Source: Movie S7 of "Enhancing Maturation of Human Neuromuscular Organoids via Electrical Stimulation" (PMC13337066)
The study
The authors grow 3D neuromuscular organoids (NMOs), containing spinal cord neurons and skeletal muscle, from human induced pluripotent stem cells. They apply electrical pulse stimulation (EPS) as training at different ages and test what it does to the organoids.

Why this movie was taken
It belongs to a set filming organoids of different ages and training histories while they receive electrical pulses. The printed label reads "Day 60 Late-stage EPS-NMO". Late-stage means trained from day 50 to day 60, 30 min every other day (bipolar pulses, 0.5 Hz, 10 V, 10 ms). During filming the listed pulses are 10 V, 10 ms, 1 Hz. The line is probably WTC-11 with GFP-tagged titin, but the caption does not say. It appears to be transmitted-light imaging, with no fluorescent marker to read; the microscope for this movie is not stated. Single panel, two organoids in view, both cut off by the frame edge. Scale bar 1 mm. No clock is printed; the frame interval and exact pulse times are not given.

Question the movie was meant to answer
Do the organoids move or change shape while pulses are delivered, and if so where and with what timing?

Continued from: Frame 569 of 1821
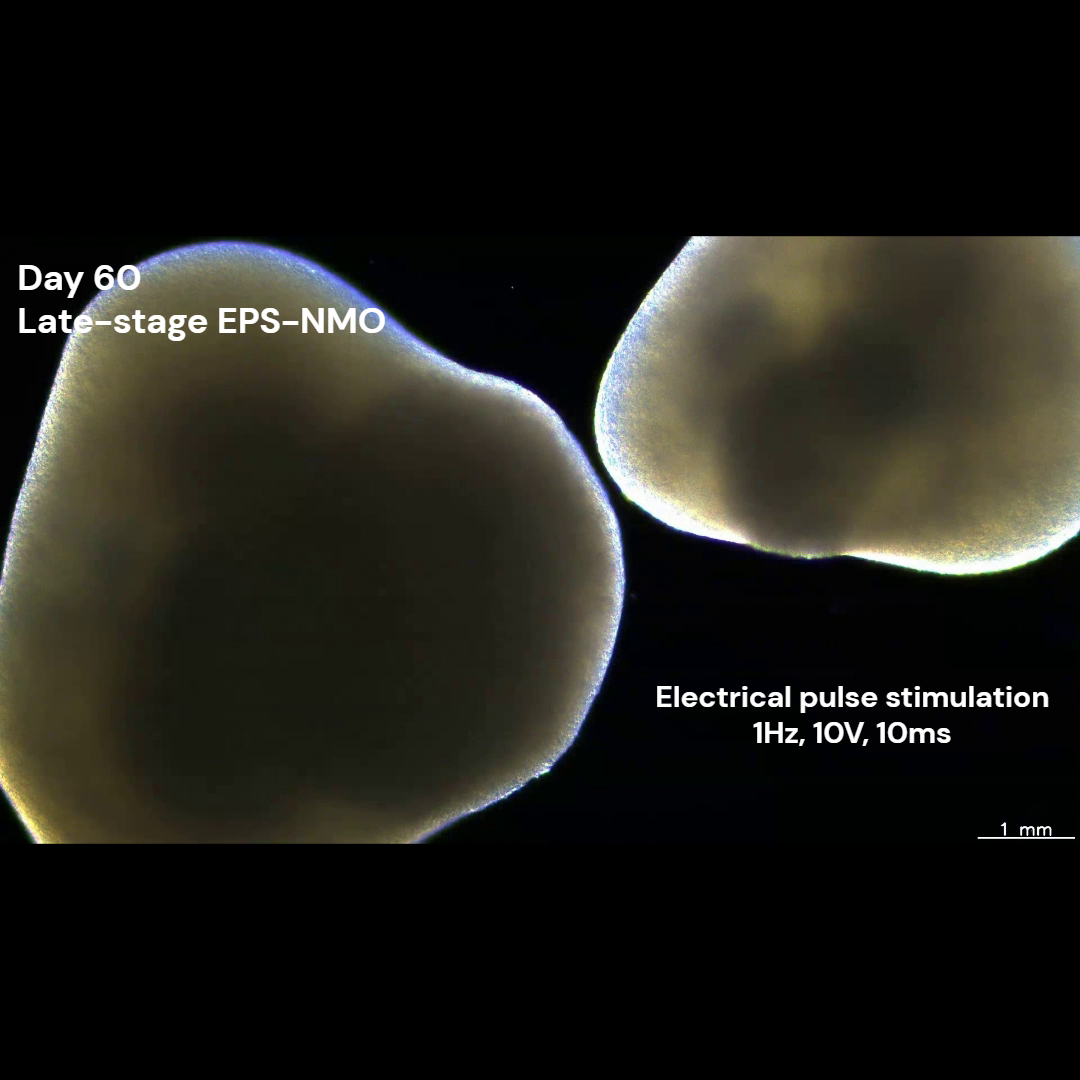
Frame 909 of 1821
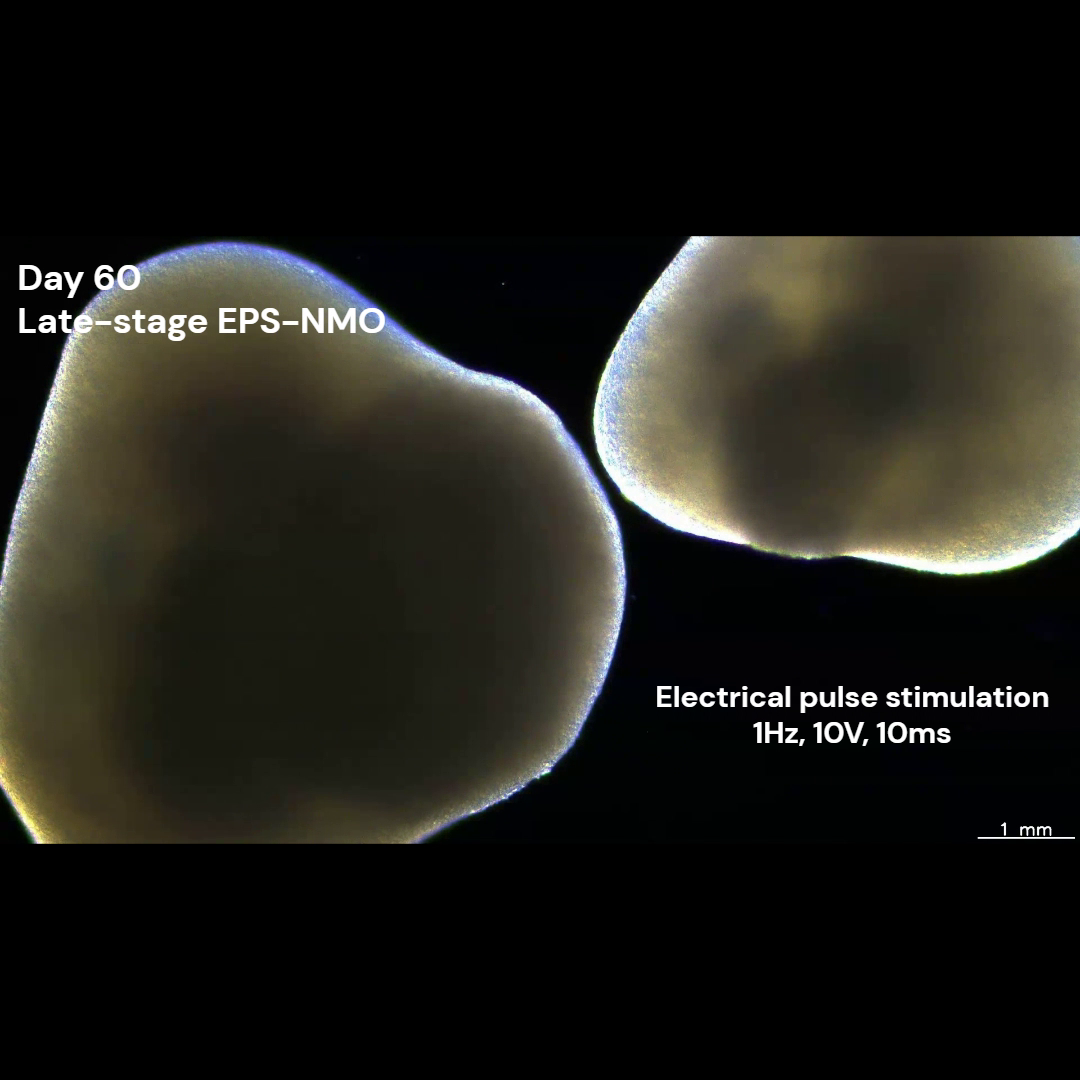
The muscle in both organoids goes on twitching, once about every 30 frames, with little sign of fatigue. Eleven further beats follow the one near 549. In the last, the larger organoid's convex flank is 15-20 µm out by 881-885, eases back by about 20 µm by 897 and is quiet to 909, so calcium reuptake and cross-bridge release apparently still separate one activation from the next. Its far margin moves inward by about 15 µm and recovers. The neighbour's free lower edge draws inward by about 14 µm by 885 and recovers by 909.

No beat is skipped, which fits a response to every pulse.

The flank now rests about 10 µm further out than at 569, so it is slowly regaining its unstimulated line. Its slow return points to tension or posture set at the start of the train gradually easing, rather than residual tension building up. The neighbour's lower edge shows no such recovery and still rests 10-15 µm inside its original line.

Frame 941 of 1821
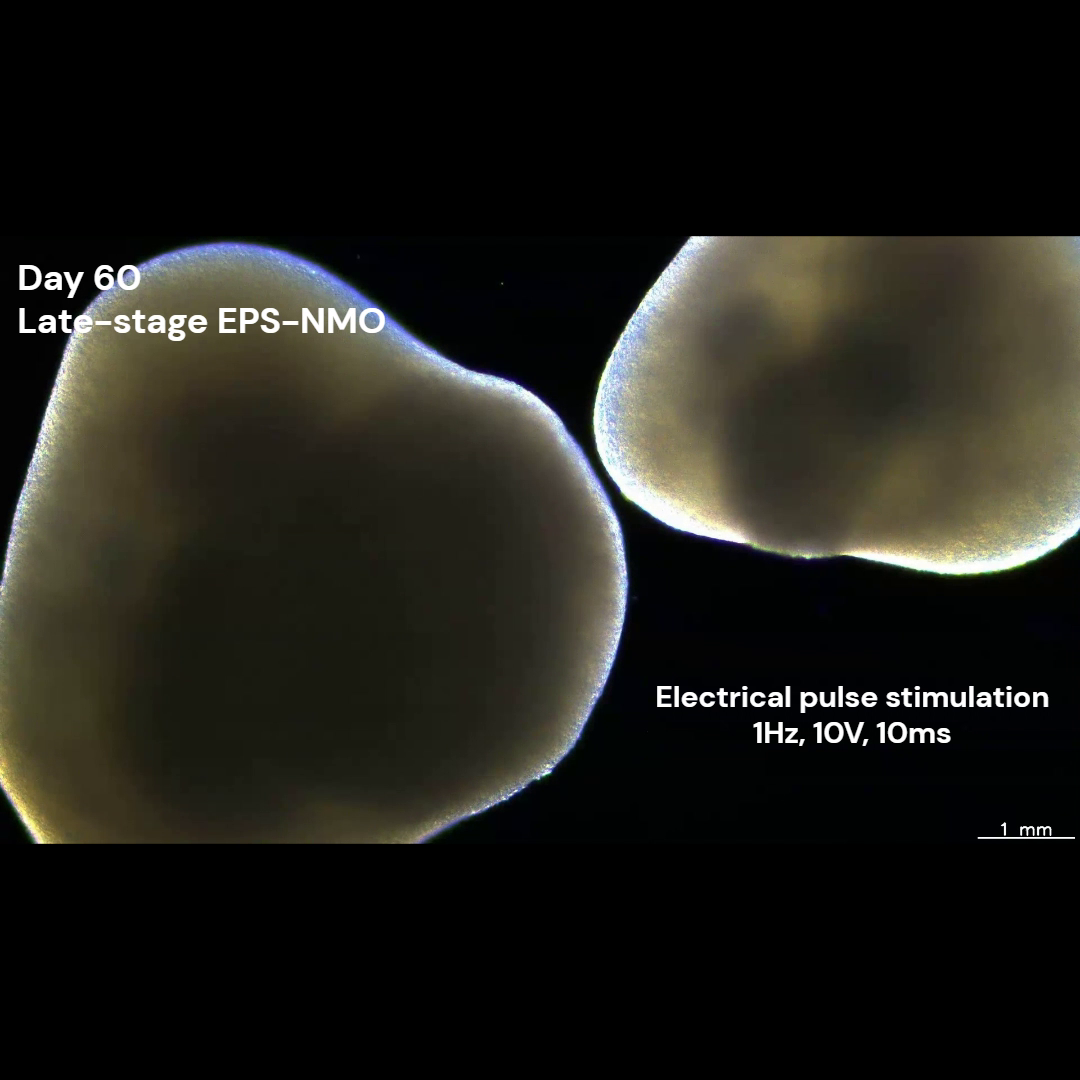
The muscle in both organoids contracts on consecutive cycles of about 30 frames. The larger organoid's convex flank is out by roughly 20 µm at frame 913, eases back to its resting line by about 930, holds to 937, then is moving out again at 941. The far margin moves inward on the same beats. The neighbour's free lower edge draws inward by about 13 µm by 917, recovers by 937 and starts inward again at 941. With the beat near 880, that gives three onsets about 30 frames apart in both tissues.

The rest between beats suggests that calcium is cleared and cross-bridges release before the next activation, so the twitches are not fusing. The flank rests near its position at 909, perhaps 5 µm further out, which argues against growing residual tension.

The larger organoid's flank moves sideways on this beat while the neighbour's lower edge moves toward its own interior. The two do not follow the same path, so a shift of the whole field cannot explain the motion. Regular timing still cannot separate nerve-driven from direct muscle activation.

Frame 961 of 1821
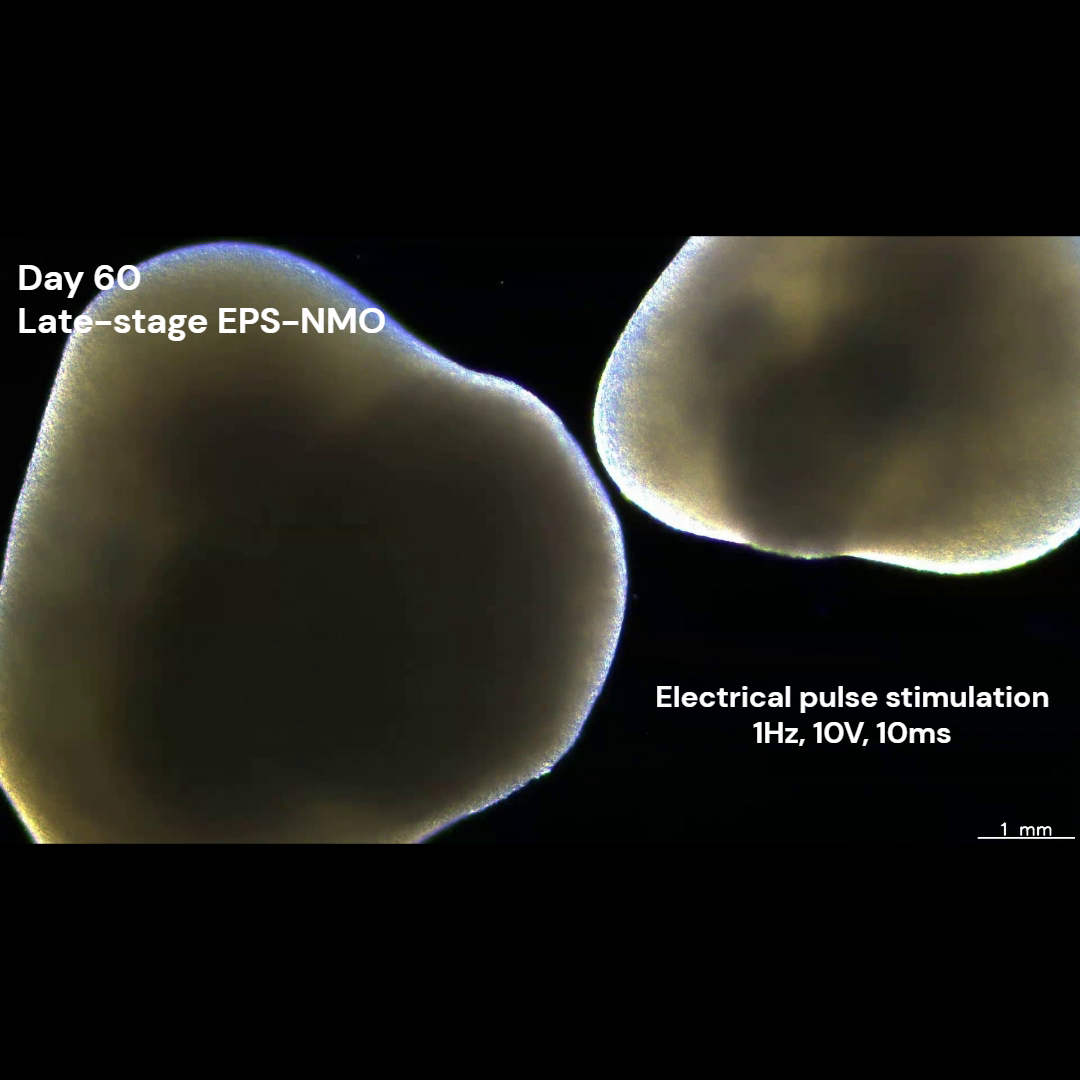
The muscle in both organoids finishes its contraction and then relaxes. The larger organoid's flank moves slightly further out to a peak near frame 945, then eases back by about 15 µm by 961, with no second outward move. The far margin, pulled inward on the same beat, recovers by about the same amount. The fibres are probably losing tension as the sarcoplasmic reticulum takes calcium back up and cross-bridges detach, while stretched passive tissue helps restore the outline. At about 30 frames per cycle the next activation would fall near frame 970, so the single return fits one twitch per cycle.

The neighbour's free lower edge does the same: it reaches its innermost position near 945 and has recovered about 10 µm by 961. The speck in the medium beside the flank follows the flank back by a similar amount, so fluid movement or a shift of the whole organoid may contribute.

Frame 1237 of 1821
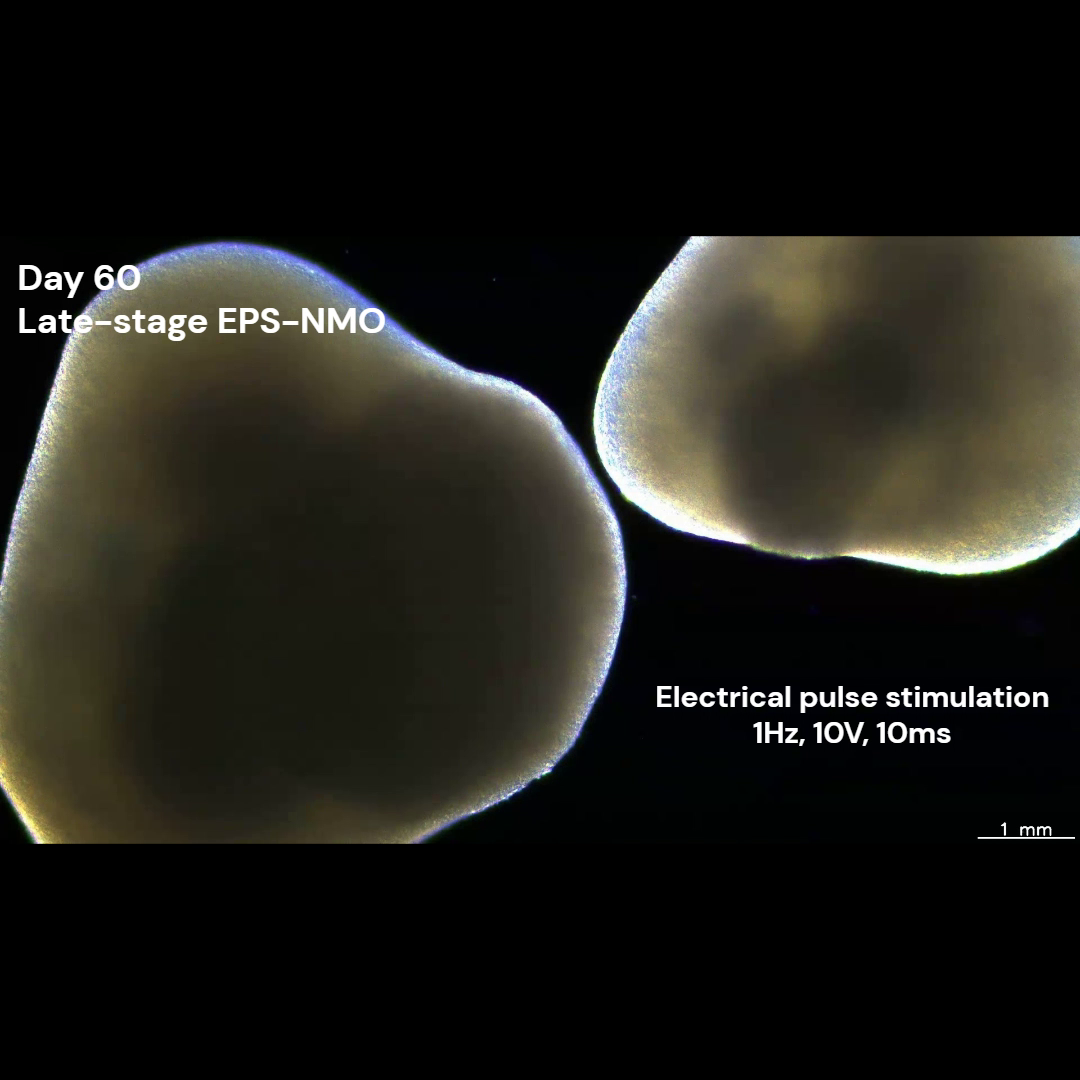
The muscle in both organoids keeps twitching in step through this interval, one beat about every 30 frames. In the last beat the larger organoid's convex flank moves outward by roughly 15-20 µm between frames 1205 and 1213, returns by about 1225 and stays quiet to 1237, while its far margin moves inward and recovers. The neighbour's free lower edge draws inward by about 11 µm by 1213 and recovers by about 1233. This flank excursion is at the small end of the range, but others in the interval are nearer 20-25 µm, so it is not evidence of fatigue. The neighbour's beats are now somewhat smaller than near the start of the train, which could be mild fatigue or a change in how the tissue is loaded.

The flank's resting line lies close to where it was near 937, which argues against residual tension building up from incomplete calcium reuptake or cross-bridge release.

Specks farther out in the medium have drifted by tens of micrometres since 961, while the one beside the flank has kept its place. It is probably tethered to the tissue, so its motion is weaker evidence for fluid flow than I suggested earlier.

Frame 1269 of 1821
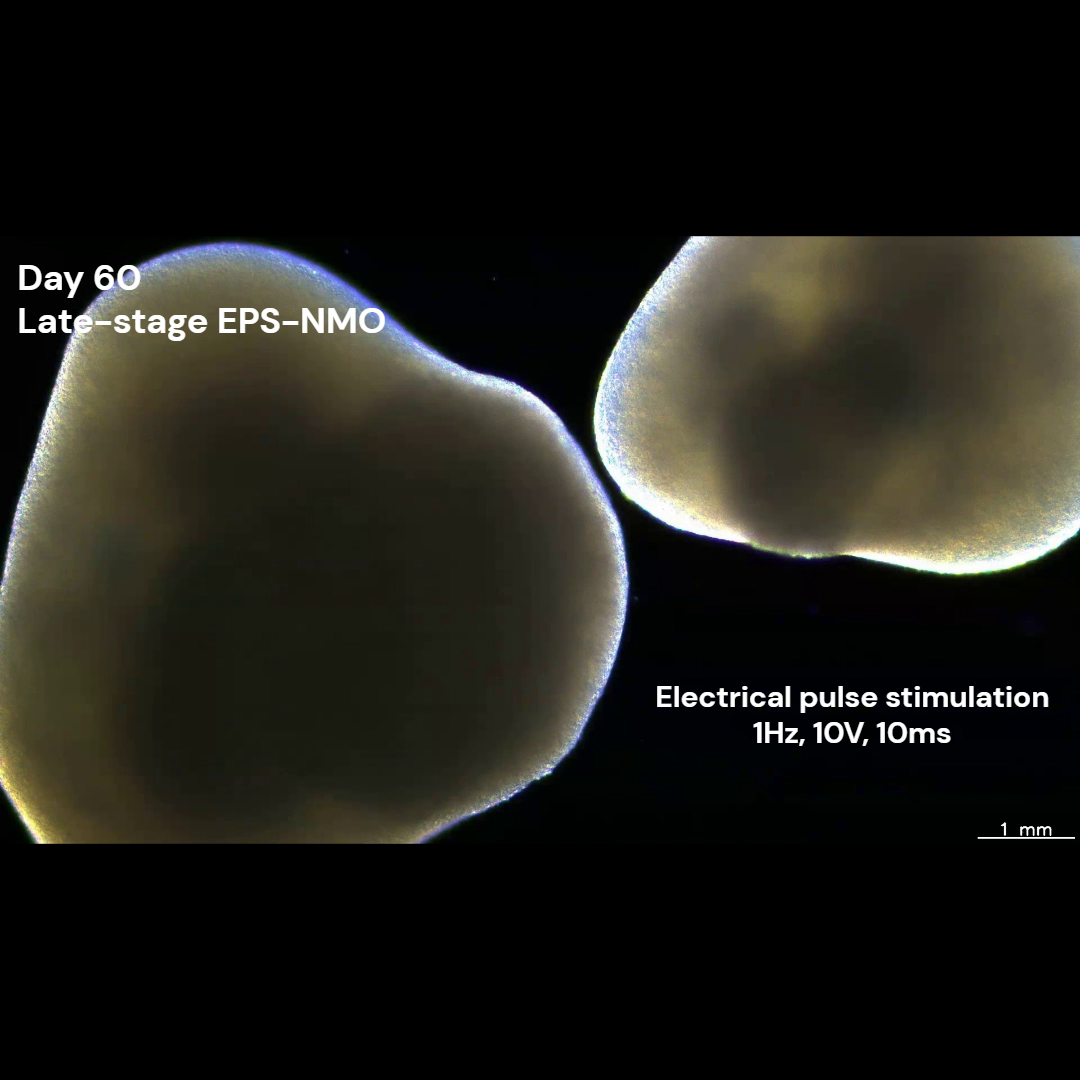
The muscle in both organoids twitches once here and begins again as the interval ends. The larger organoid's convex flank moves outward by about 23 µm between frames 1237 and 1241, eases back by about 1257, stays quiet to 1265, then is out again by 1269. Its far margin moves inward by about 18 µm on each beat. The neighbour's free lower edge draws inward by about 11 µm by 1241-1245, recovers over the next 20 frames and moves in again by 1269. The onsets match the times near 1240 and 1270 predicted from the 30-frame rhythm, which strengthens the case for one twitch per pulse, although the pulses themselves remain unseen.

The flank's excursion is close to the early ones, so excitation and calcium release seem to hold up late in the train there, and its return to rest suggests calcium reuptake finishes within each cycle. The neighbour's edge is still easing outward until shortly before its next beat, so its recovery takes up nearly the whole cycle.

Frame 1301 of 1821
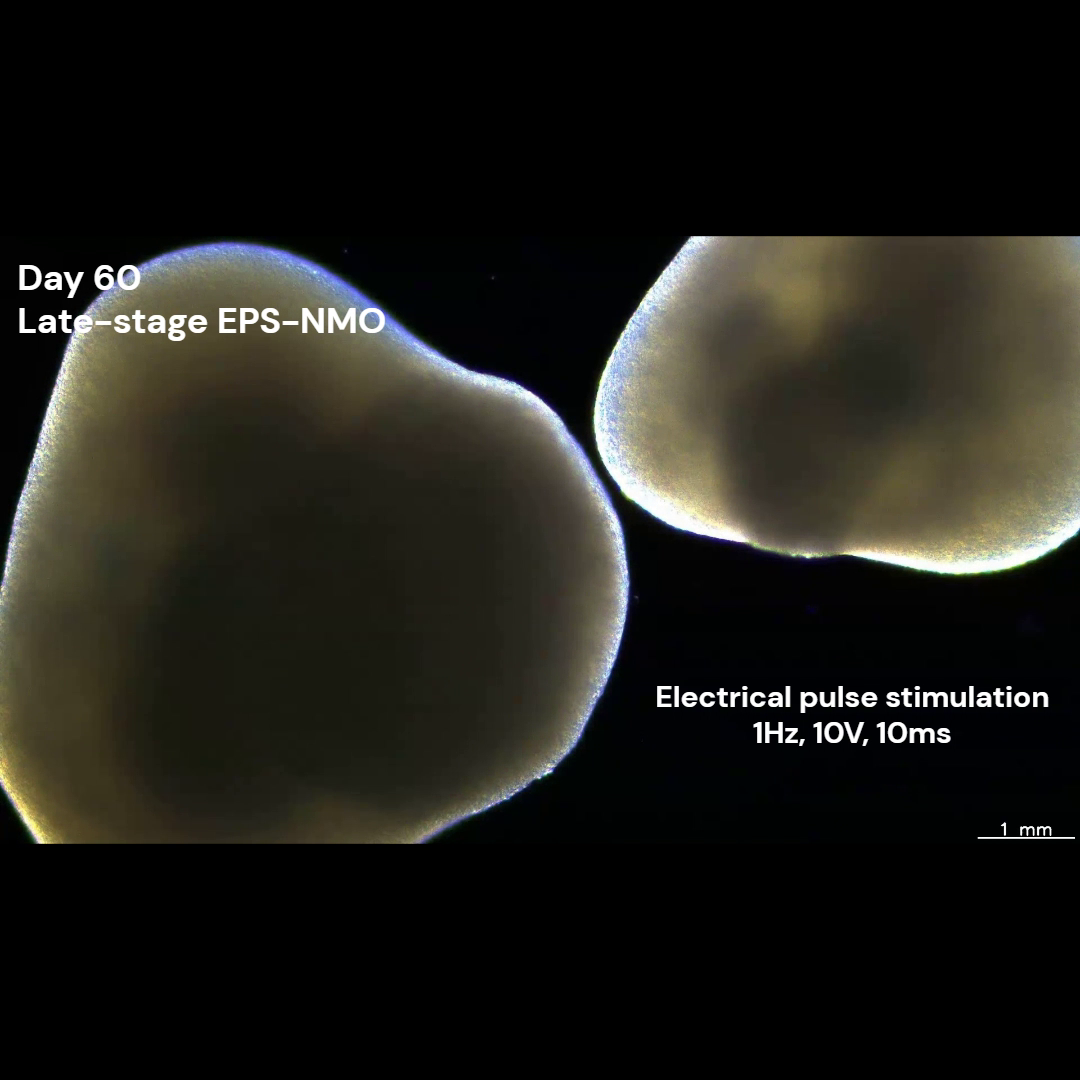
The muscle in both organoids completes the twitch that was under way at frame 1269 and starts another near the end. The larger organoid's convex flank peaks near 1273, eases back by about 17 µm by 1293, then is out again by 20 µm at 1301. The neighbour's free lower edge, drawn in by about 10 µm, recovers by 1297 and is in again by the same amount at 1301. With the onset near 1240, that makes three consecutive cycles close to 30 frames in both tissues, which supports one twitch per pulse.

The flank's fall takes about 15-20 frames while the rise fits within about five, as expected if calcium release is quick and reuptake and cross-bridge detachment are slower. No step shows activation being skipped or fusing with the next.

The speck beside the flank follows it both ways, consistent with being tethered.

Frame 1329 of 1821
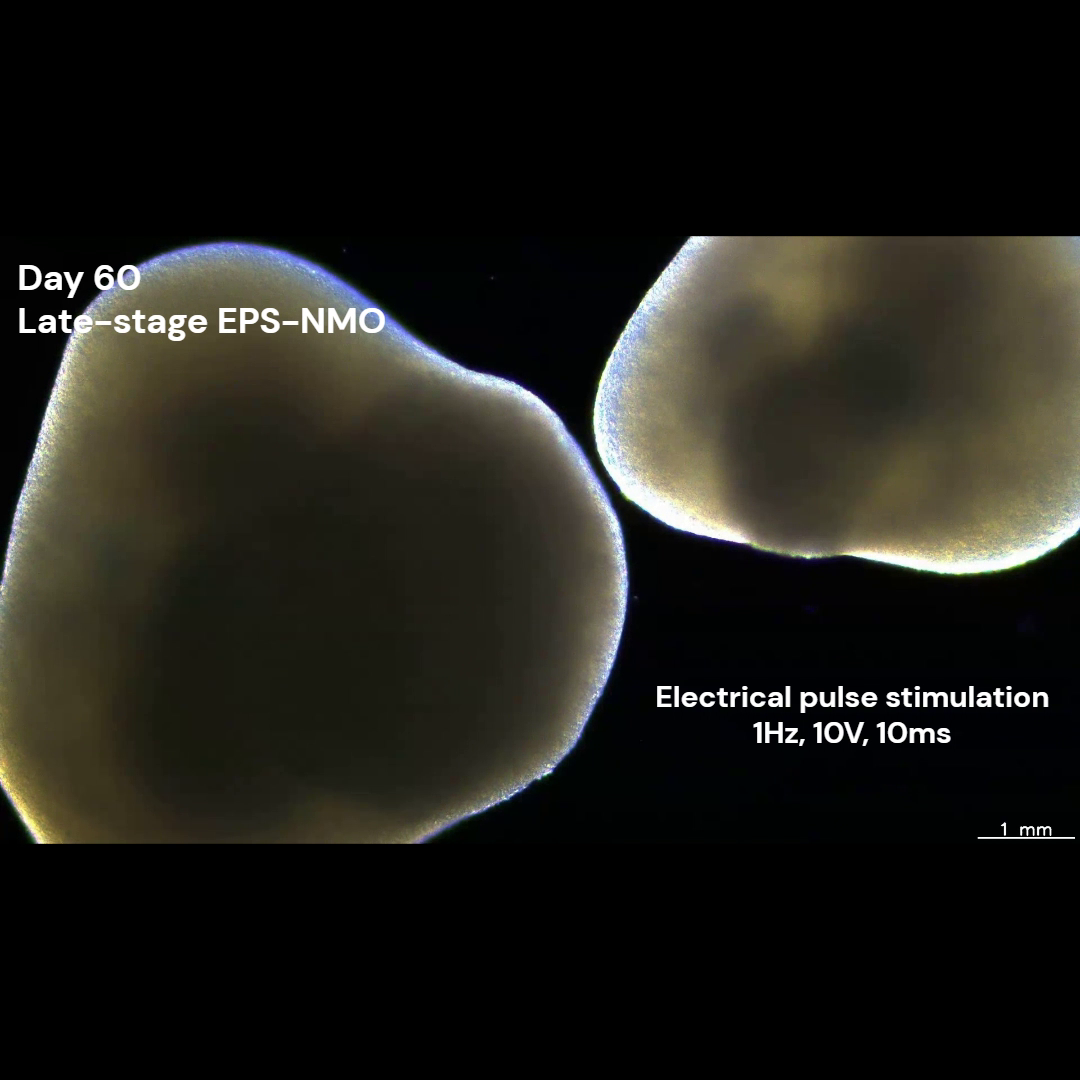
The muscle in both organoids relaxes from the twitch that began just before frame 1301, and another twitch has begun by 1329. The larger organoid's convex flank eases back by about 20 µm between 1301 and 1321, holds to 1325, then is out again by about 12 µm at 1329. The far margin recovers and is then pulled inward again at the same moment. The neighbour's free lower edge recovers by about 10 µm and starts inward once more. The new onset falls where the 30-frame rhythm predicts, which again fits one twitch per pulse.

The flank's decline takes about 15-20 frames, as expected if calcium reuptake and cross-bridge detachment set its pace, with the elastic recoil of passive tissue probably helping. Its return to the resting line of the previous cycle leaves no sign of added residual tension.

The tethered speck follows the flank.

